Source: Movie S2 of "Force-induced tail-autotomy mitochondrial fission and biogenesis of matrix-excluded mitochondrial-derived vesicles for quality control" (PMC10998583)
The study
The authors use an optogenetic tool to apply pulling force to mitochondria inside living cultured cells, and film how the mitochondria behave. iLID-tdTomato-Omp25 sits on the outer mitochondrial membrane; KIF5A-GFP-SspB is a truncated kinesin motor that cannot bind its normal cargo. Blue light makes iLID and SspB bind within seconds, bringing the motors to mitochondria; the binding reverses without blue light.

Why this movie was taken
To compare stimulated and unstimulated mitochondria in the same COS-7 cell. Blue light is given to one side only, as repeated pulses (200 ms at 1 s intervals in the methods); the other side is the control. Single greyscale panel, mitochondria bright (presumably the tdTomato signal). In labelled frames a yellow vertical line splits the field, with "+ blue light" on the right. The first frame has no line or clock, so it is probably before illumination, but this is not stated. A printed clock reads 120 s in the last usable frame; frame interval not given. 100× objective; scale bar 10 µm.

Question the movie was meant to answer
Do mitochondria on the illuminated side differ in shape or behaviour over time from those on the non-illuminated side, and if so how?

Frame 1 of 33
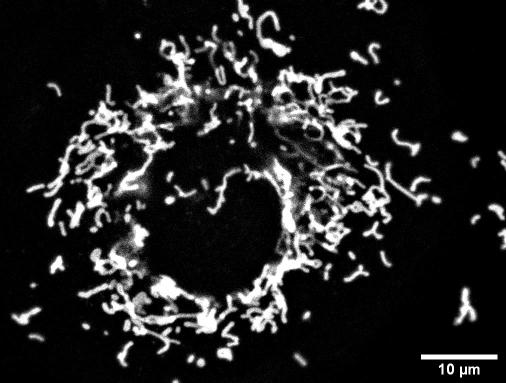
The mitochondria of this COS-7 cell are at what is probably their resting arrangement, before motors are recruited. iLID-tdTomato-Omp25 presumably outlines them through their outer membranes: short tubules, branched pieces and a few rings crowd around the unlabelled nucleus, while separate rods, dots and small Y shapes lie farther out, where the cell is thinner. Around the nucleus they overlap too densely to tell touching from fused.

In mammalian cells generally, fusion by mitofusins and OPA1 balances Drp1-driven fission, often at ER contacts, while kinesin-1 and dynein carry mitochondria outward and inward along microtubules. The truncated KIF5A-GFP-SspB cannot bind its normal cargo, so it should pull mitochondria only once blue light joins SspB to iLID. Because microtubule plus ends mostly face the periphery, the expected force is outward; the test is whether it merely moves mitochondria or also stretches, thins or divides them.

Both halves already contain tubules and fragments, so short mitochondria alone will not show a response to light. The side to be illuminated also has more isolated mitochondria far from the nucleus, so each side must be compared with its own start. One still frame cannot reveal motility, tension or membrane potential, and neither motors nor microtubules are visible.

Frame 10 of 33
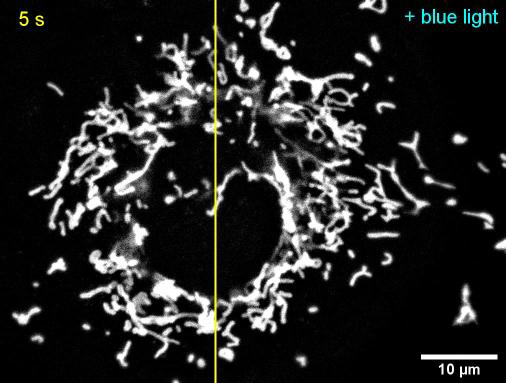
Within the first 5 s of pulsed blue light, mitochondria on the illuminated side are being pulled, while most on the control side keep their shape and place. Up to the clock's 0 s the movie repeats a single still of the starting arrangement, so it shows the pre-response state but says nothing about how much these mitochondria moved before light.

Beyond the nucleus on the lit side, a curved mitochondrion has become a bulb with a thin outward tail, and tubules at the edge of the crowded zone now point outward, straighter and more parallel. A branched one toward the periphery has splayed, pointed feet, as if pulled at several points. Recruited KIF5A probably grips patches of outer membrane and walks along microtubules, drawing out tubules where the rest of the organelle resists through drag or tethers. Another thin tail points inward, perhaps a tethered trailing end.

Shifts of a few micrometres in 5 s fit kinesin-1 speeds. Some pieces cannot be matched across this gap, so division is not established; thinning is.

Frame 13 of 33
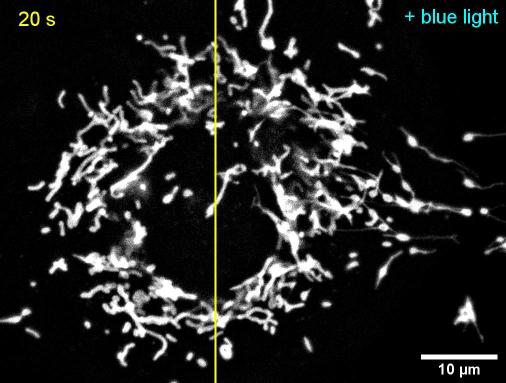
Over the next 15 s, sustained pulling turns illuminated mitochondria from tubules into bulbs joined by threads. A separate straight rod first grows a thin outward tail (10 s), then collects its width into a bulb as the tail lengthens. Two three-armed mitochondria straighten into spindles, then into bulbs with a thread at each end. The large branched mitochondrion is drawn outward, and by 20 s this region holds several bulbs along fine strands. Tension probably narrows the membrane between motor-held and resisting points, displacing contents into bulbs. Omp25 marks only the outer membrane, so the threads may lack matrix; when mitochondria were pulled by suction in other cells, matrix gathered into pearls while the outer membrane between them at first stayed intact (PMC8942278).

Along the nuclear edge, a gap opens in an apparently continuous chain by 10 s; it could be breakage or parting neighbours. Most bulbs still have threads, so pearling here is not yet division.

Control mitochondria mostly keep their tubular form, with one clear exception: a peripheral mitochondrion stretches outward by 10 s, and by 15 s its inner end is a bulb on a narrow neck. Stray light, dark-state binding or its own motors could explain this, so beading is not exclusive to the lit side.

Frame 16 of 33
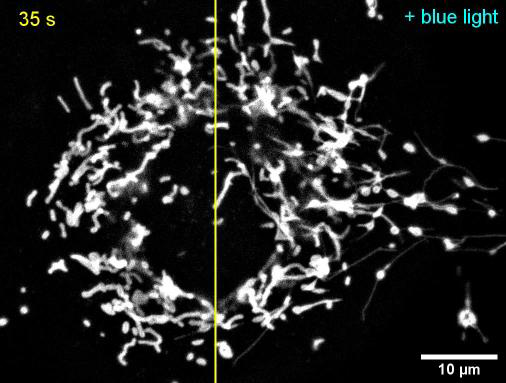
Sustained pulling now appears to separate some bulbs from their threads, the first good sign of division here. Beyond the nucleus, one of the two formerly three-armed mitochondria still joins its bulb to a long outward tail at 25 s; at 30 and 35 s an oval bulb sits there alone, and the thread lies a clear gap away, with a swung-aside end. A rounded body casting off its thin tail is the form called tail autotomy in naturally dividing COS-7 mitochondria. The link may instead have thinned below detection, and Omp25 cannot show whether the inner membrane divided too.

Stretching alone does not guarantee rapid breakage: the other three-armed one, now a bulb with paired threads, roughly doubles its span to about 14 µm, yet both threads remain visible. The large peripheral mitochondrion rounds into a ring-like body with threads, perhaps a swollen outer-membrane outline. Nearer the nucleus, clumped mitochondria send out fine processes, and tubules along its edge become long strands, so force reaches the crowded network.

Control mitochondria stay mostly tubular, but the stretched, beaded peripheral one also appears to divide: its neck is gone by 30 s, and by 35 s two round bodies sit several micrometres apart. The same stretch-bead-separate course can therefore run outside the lit half.

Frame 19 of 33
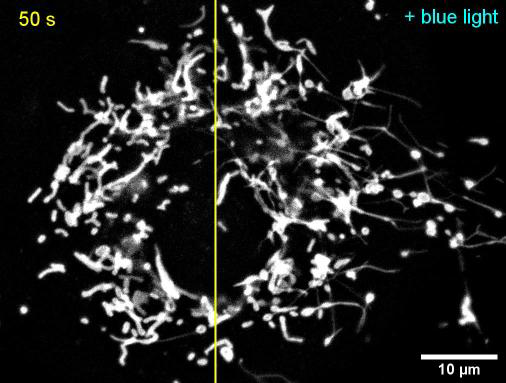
Sustained pulling now reorganises the crowded network on the lit side, as well as its outlying bulbs. Beyond the nucleus, clumped mitochondria become star-shaped, with tubules and threads radiating outward. Many motors probably pull on a mass held together by entanglement, shared membrane or tethers. Isolated round pieces lie around these clumps by 50 s, but few can be traced to a parent, so more division is likely, not proven.

Near the cell's lower edge, pulling brings two mitochondria together. A rod lengthens by 40 s into a thin, upturned tip with no bulb on it, just short of the bulb that carries paired threads. By 45 s a bulb of similar size meets the rod's tip and still trails a thread to the same place as before, so it is probably that neighbour, shifted about 2 µm and without its outward thread. The narrow link between them persists at 50 s; contact, tethering and fusion look alike here. Another thread, reaching far from a clump at 40 s, no longer extends so far at 45 s, through rupture, recoil or loss of focus. The peripheral ring-like body becomes a compact wedge, so its rounded form was transient.

Control mitochondria remain mainly tubular, although one clump extends a tapered process along the nuclear edge at roughly a quarter of a micrometre per second; remodelling there is sparser.

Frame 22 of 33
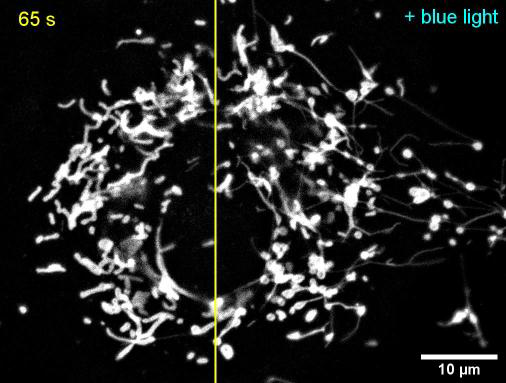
Continued pulling now turns more of the crowded lit-side network into beads and small round pieces. Along the nuclear edge, a tangled clump is drawn out by 60 s into a beaded strand reaching the mass above it; at 65 s several rounded pieces, some ring-like in outline, lie along that path. Separation after pearling is likely there, though the thinnest links could fall below detection. Near the lower cell edge, the rod and the bulb that met it stay joined by a curved, narrow link, while the bulb still trails its other thread, so thinned membrane can last tens of seconds without breaking.

The star-shaped mass compacts into a thick body with a forked foot, while the peripheral wedge becomes three-armed; motors probably pull them along several microtubules. An isolated oval mitochondrion rounds up with a thread reaching it by 60 s, but membrane continuity or mere crossing cannot be told.

Control mitochondria remain largely tubular and recognisable. Their tapered nuclear-edge process keeps lengthening without obvious pearling, so pulling itself is not exclusive to the lit side.

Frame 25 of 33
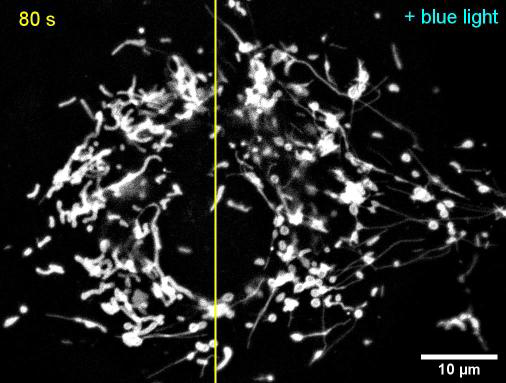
Pulled mitochondria on the lit side now strain or lose some of their connections while others keep stretching. Near the lower cell edge, the link between the rod and the bulb that met it is straight and taut until 75 s; by 80 s it is kinked and fainter, with a tiny dot beside it, but can still be followed past the bulb. Lost straightness suggests released tension, so the two may be parting, although the bulb probably came from another mitochondrion and this need not be division. The peripheral three-armed mitochondrion loses its long thread by 75 s and then bends into an arch, but that thread was also interrupted at 60 s and traced again at 65 s, so focus or a crossing neighbour could explain the loss. A far bulb's long thread is gone by 70 s.

Meanwhile, a clump beside the nucleus sends a process several micrometres toward the lower edge, and small ring-outlined pieces multiply around it. Those outlines fit Omp25 marking the surface of rounded mitochondria.

Control mitochondria stay mainly tubular. The nuclear-edge process reaches its full extension, about 10 µm beyond its 35 s position, by 75 s and then curls at its tip. Beside the boundary near the lower edge, fine threads, a thin-tailed spindle and a few round bodies appear, so the lit-side form spills over where stray light or mitochondria pulled across are likeliest.

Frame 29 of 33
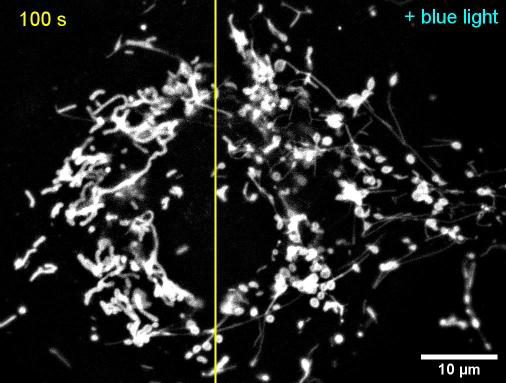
Pulling on the lit side now yields mostly small, rounded mitochondria, as crowded clumps break into smaller pieces while some threads persist. Near the lower edge, the kinked rod and the bulb it had met are clearly apart by 85 s, the rod's end curling back as if released; because the bulb probably belonged to another mitochondrion, this is a lost connection rather than proven division. Along the nuclear edge, the drawn-out chain shifts and thickens, then by 100 s becomes shorter clumps ringed by ring-outlined bodies. The peripheral arch is drawn into a triangle by 90 s; by 95 s a beaded strand lies a narrow gap from a stubby piece. A neighbour above may have supplied part of the strand, and so small a gap does not settle division.

Below the nucleus, a clump meeting control tubules at the boundary moves into the lit half by 90 s, leaving a gap that widens by 100 s. Motors probably pulled it away, but fission cannot be told from parting neighbours. A rod over the nuclear area bends into an L, then a hook, without thinning, so lit mitochondria differ in response.

Control mitochondria stay tubular. Their nuclear-edge process has stopped extending: its tip loops back and its shaft meets neighbouring tubules, by fusion or overlap, while the loop shrinks, still without pearling. Elongation alone need not fragment a mitochondrion.

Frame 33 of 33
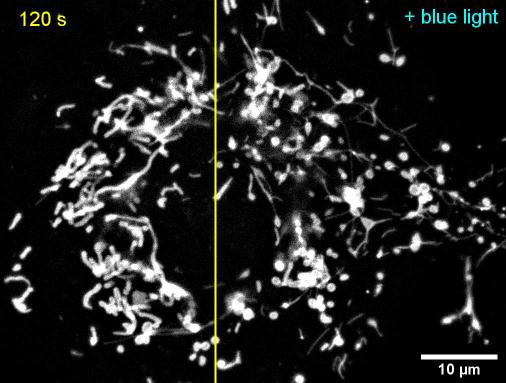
Sustained pulling now mainly breaks or releases long threads, leaving the lit side dominated by rounded mitochondria and small clumps. A body beside the star-shaped clump is pulled into a triangle, its long arm reaching a distant bulb at 115 s; by 120 s that arm tapers to a free-looking tip, so the two probably separated. A long thread from the lower nuclear-edge clump remains at 115 s but is gone 5 s later, while a nearby bulb has short, beaded processes. Rupture and recoil would fit, though thinning below detection would too.

The peripheral strand and stubby piece nearly touch at 105 s, stand apart by a dark gap at 110 and 115 s, and are bridged again at 120 s, forming a Y. They may have stayed linked by membrane too thin to detect, or touched or fused anew, so gaps lasting 5–10 s are weak evidence of division.

Control mitochondria bend and shift, but most remain tubular, including the shaft of the nuclear-edge process; the few round bodies and threads lie close to the boundary near the lower edge. The side difference therefore supports light-recruited force driving thinning, pearling and probable division; whether Drp1 assists, and whether inner membranes divide, remains unseen.

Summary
ILID on the outer mitochondrial membrane captures KIF5A-GFP-SspB under blue light, so kinesin motors can pull mitochondria along microtubules. Motors, microtubules and inner membranes are unseen here. Before pulling, both halves of the cell held tubules, branched pieces and fragments. By 5 s, lit mitochondria pointed outward and some had thin tails. By 20 s, several had become bulbs joined by threads, probably because tension narrowed the membrane between gripped and resisting points and pushed contents into bulbs. At 30 s one bulb lost its visible tail, the clearest probable division on the lit side, and by 50 s the crowded network had formed star-shaped clumps with radiating threads. A rod and a bulb that met by 45 s stayed linked until 80 s and were apart by 85 s, but probably came from two mitochondria. By 100–120 s small rounded mitochondria and compact clumps dominated the lit side, with some threads remaining. Control mitochondria stayed mainly tubular, with exceptions: one peripheral mitochondrion stretched, beaded and probably divided by 30 s, one process lengthened along the nucleus, and a few threads and round bodies appeared beside the boundary.

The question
Yes. Illuminated mitochondria were pulled, thinned and beaded within 5–20 s, then became mostly rounded pieces and clumps by 100–120 s, while control mitochondria remained largely tubular. Separately outlined mitochondria roughly doubled on the lit side (43 to 98) but barely changed on the control side (33 to 36); clumping and faint links make these counts approximate. The movie answers the shape and behaviour question clearly for this one cell: compare frame 1 with frames 13, 19, 25 and 33. It answers only partly whether pulling divides mitochondria. Frame 15 shows probable separations on both sides, but thin links could fall below detection, and a gap between two peripheral pieces opened and closed repeatedly from 95 to 120 s. The frames before 0 s repeat one still, so baseline motility is unknown here; in companion movies of other cells with both constructs, mitochondria stayed mainly tubular for 300 s before light. Without a lit, motor-free control, a direct light effect cannot be excluded, although early directional tails favour pulling, as does the companion single-pulse cell, where threads were drawn out and mostly relaxed within about 100 s.

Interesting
First, some threads lasted tens of seconds while one tail detached within about 30 s of light. Thinning may therefore not suffice for division; a second step could set the timing. In other work, Drp1 was recruited to pulled, pearled mitochondria before they split (PMC8942278), and cells lacking Drp1 thinned under force without dividing (PMC5679753). Whether this holds here is a guess; test it by imaging Drp1 and matrix markers during pulling, with and without Drp1 knockdown.

Second, many late lit mitochondria are round with ring-like outlines. I am confident of the shape, less of its cause: tubules may have collapsed into spheres after breakage, or mitochondria may have swollen through depolarisation or light stress. Membrane-potential, calcium and matrix-volume reporters, plus light without the motor, would separate these.

Third, two control mitochondria answered stretching differently. The nuclear-edge process lengthened about 10 µm between 35 and 75 s, near 0.25 µm per second, without pearling, whereas the free peripheral one beaded within 15 s. Pearling may need a threshold of force or pulling rate, or depend on how much tubule can feed the extension. Confidence is low, since each is a single case; grading the light dose and measuring extension rate would test it.

